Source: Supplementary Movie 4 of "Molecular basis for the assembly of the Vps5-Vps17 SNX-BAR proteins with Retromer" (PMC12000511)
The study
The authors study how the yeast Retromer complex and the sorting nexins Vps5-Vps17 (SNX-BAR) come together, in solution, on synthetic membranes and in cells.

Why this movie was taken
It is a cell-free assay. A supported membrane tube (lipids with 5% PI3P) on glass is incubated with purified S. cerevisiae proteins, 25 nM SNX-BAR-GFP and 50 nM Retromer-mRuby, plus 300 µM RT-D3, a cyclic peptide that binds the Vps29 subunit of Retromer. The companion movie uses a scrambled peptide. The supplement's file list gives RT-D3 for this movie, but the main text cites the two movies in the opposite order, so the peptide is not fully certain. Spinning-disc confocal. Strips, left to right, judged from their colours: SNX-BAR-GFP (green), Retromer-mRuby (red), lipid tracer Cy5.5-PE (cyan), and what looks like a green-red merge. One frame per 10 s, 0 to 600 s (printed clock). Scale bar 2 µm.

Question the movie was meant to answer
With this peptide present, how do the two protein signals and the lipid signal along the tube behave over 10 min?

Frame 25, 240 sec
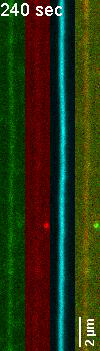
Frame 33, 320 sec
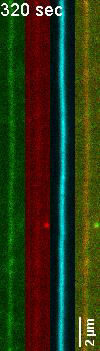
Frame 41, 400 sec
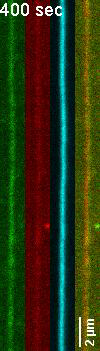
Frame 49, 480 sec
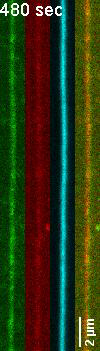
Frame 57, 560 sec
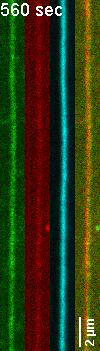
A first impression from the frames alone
The merge assigns the two proteins the opposite way round from the single strips, so channel identity needs confirming. Frames: the speck is strong in the strip read as Retromer-mRuby and nearly absent from the SNX-BAR-GFP strip, yet the merge draws it in the hue used for SNX-BAR-GFP. The tube line, strong in the SNX-BAR strip and weak in the Retromer strip, is drawn in a Retromer-leaning hue. One of the two displays is therefore swapped. Inference: a swapped merge lookup is likeliest, because Vps5-Vps17 binds PI3P directly and should give the stronger line. If the single strips were the swapped ones, the strong layer would be Retromer and the lagging protein would be SNX-BAR, which would reverse the order of arrival and the reading of the peptide effect. The notes took strip identity from display colour and missed this conflict. The authors' reply already reports that these two movies were mislabelled, so a check is worthwhile.

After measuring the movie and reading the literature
Red and green swapped in movie's merge strip
In this one movie the combined-colour strip was made with red and green swapped; the separate strips match the published figure, so the display is wrong but there is no sign that the biology is.

Two things could not be tested: the raw wavelengths, and how the error arose. What follows concerns one file.

The first reader saw a real conflict: in Movie 4 the protein that is strong on the tube in the single strips is drawn in the other protein's colour in the merge. In 61 of 61 frames the green strip (labelled SNX-BAR-GFP) matches the merge's red layer better, and the red strip (Retromer-mRuby) matches its green layer better (r 0.89 vs 0.56 and 0.80 vs 0.62). In companion Movie 5 the same test gives this crossed answer in 0 of 61 frames, so the test can tell the two apart. The swap is already there in the noise at 0 s, so it belongs to the whole file rather than starting at frame 18. The speck, first seen at 170 s, is bright in the red strip and in the merge's green layer. The exchange is not perfectly clean: the merge's red layer also carries about half of the red strip's signal, perhaps from video compression, which I did not test.

Which display is wrong? The evidence favours the merge. Fig. 6A very probably prints the same tube, with the same speck at the same position; its strips agree with the movie and its merge shows a green line and a red speck. The two channels are also slightly misregistered sideways: the red-strip line lies right of the green by 1.32 px in Movie 4 and 1.20 px in Movie 5, 12 of 12 tube blocks each, while the merges have opposite order. This assumes that both movies were cropped in the same orientation; the lengthwise shift, near zero in both, could not check that. Last, RT-D3 targets Vps29, a Retromer subunit. The paper's 14-tube curves and their replot in Fig. S13E show both proteins reduced, Retromer proportionally more. These figures rest on the authors' own labels, so they show consistency only.

The reader's favoured inference, a swapped merge lookup, is therefore well supported. The larger worry, that the arrival order and the peptide effect are inverted, is not; I leave about 2% for swapped strips in this movie.

The paper's text, figures and review file, as far as I read them, do not mention the merge error. The review file reports a different mistake, the exchange of Movies 4 and 5. The main text still cites them opposite to the file list, and the content agrees with the file list. Also, Fig. 6A's '2 min' panels contain specks that the movie clocks place at 170 s and 130 s. This is a display artefact, of use only to someone reading colours from this movie's merge.

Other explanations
A. Movie 4's single strips are swapped and its merge is right. About 2%. Against: Fig. 6A shows the same strips with an uncrossed merge, and the sideways shift order matches Movie 5. It would also mean a peptide against Vps29 (Retromer) reduces SNX-BAR more than Retromer, whereas the paper reports the opposite. For: no metadata; the shift test depends on crop orientation.
B. Strips of both movies and the figure share one wrong assignment. About 1%. No test here can exclude it; no evidence for it.
C. Only apparent, from contrast scaling, codec or bleed-through. About 1%. Against: scaling cannot move the speck to green while moving the tube line to red, and the positional shift also reverses. For: substantial cross-mixing does exist in the merge (0.50 and 0.14).
D. The Movie 4/5 mix-up raised in review explains it. Rejected: that exchanged whole files between peptides, not channels, and Movie 5's merge is normal.

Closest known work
Nearest: PMC12000511 (source; passages and figures opened). Same experiment, with uncrossed merge colours in Fig. 6A. What is left as new is only a note that 1 supplementary file has its merge layers exchanged.
PMC13043683 (EMBO J 2026; passages opened): similar tube assay with yeast SNX-BAR and Retromer; tags on Vps17 and Vps29; SNX-BARs alone can scaffold tubes at elevated concentration. Compatible with SNX-BAR binding without Retromer; nothing on this file.
Other hits (PMC7990337, PMC9108610 and others) were seen as abstracts only. The original assay paper (Gopaldass 2023) did not appear in my searches.

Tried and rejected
Offset scan: crossed pairs match best at zero offset in Movie 4. Frame-mispairing null; it also shows that persistent structure alone gives sizeable correlation (Movie 4 crossed 0.61 and 0.29; Movie 5 up to 0.74). Positive control on Movie 5 returns uncrossed. Line width as a wavelength test: uninformative (1.88 vs 2.03 px; 1.97 vs 1.96). Lengthwise shift as an orientation test: uninformative, near zero in the strips of both movies. Time-resolved tube changes give the same crossed answer. Movie 5's last frame jumps in brightness in all protein layers; it does not affect the result.

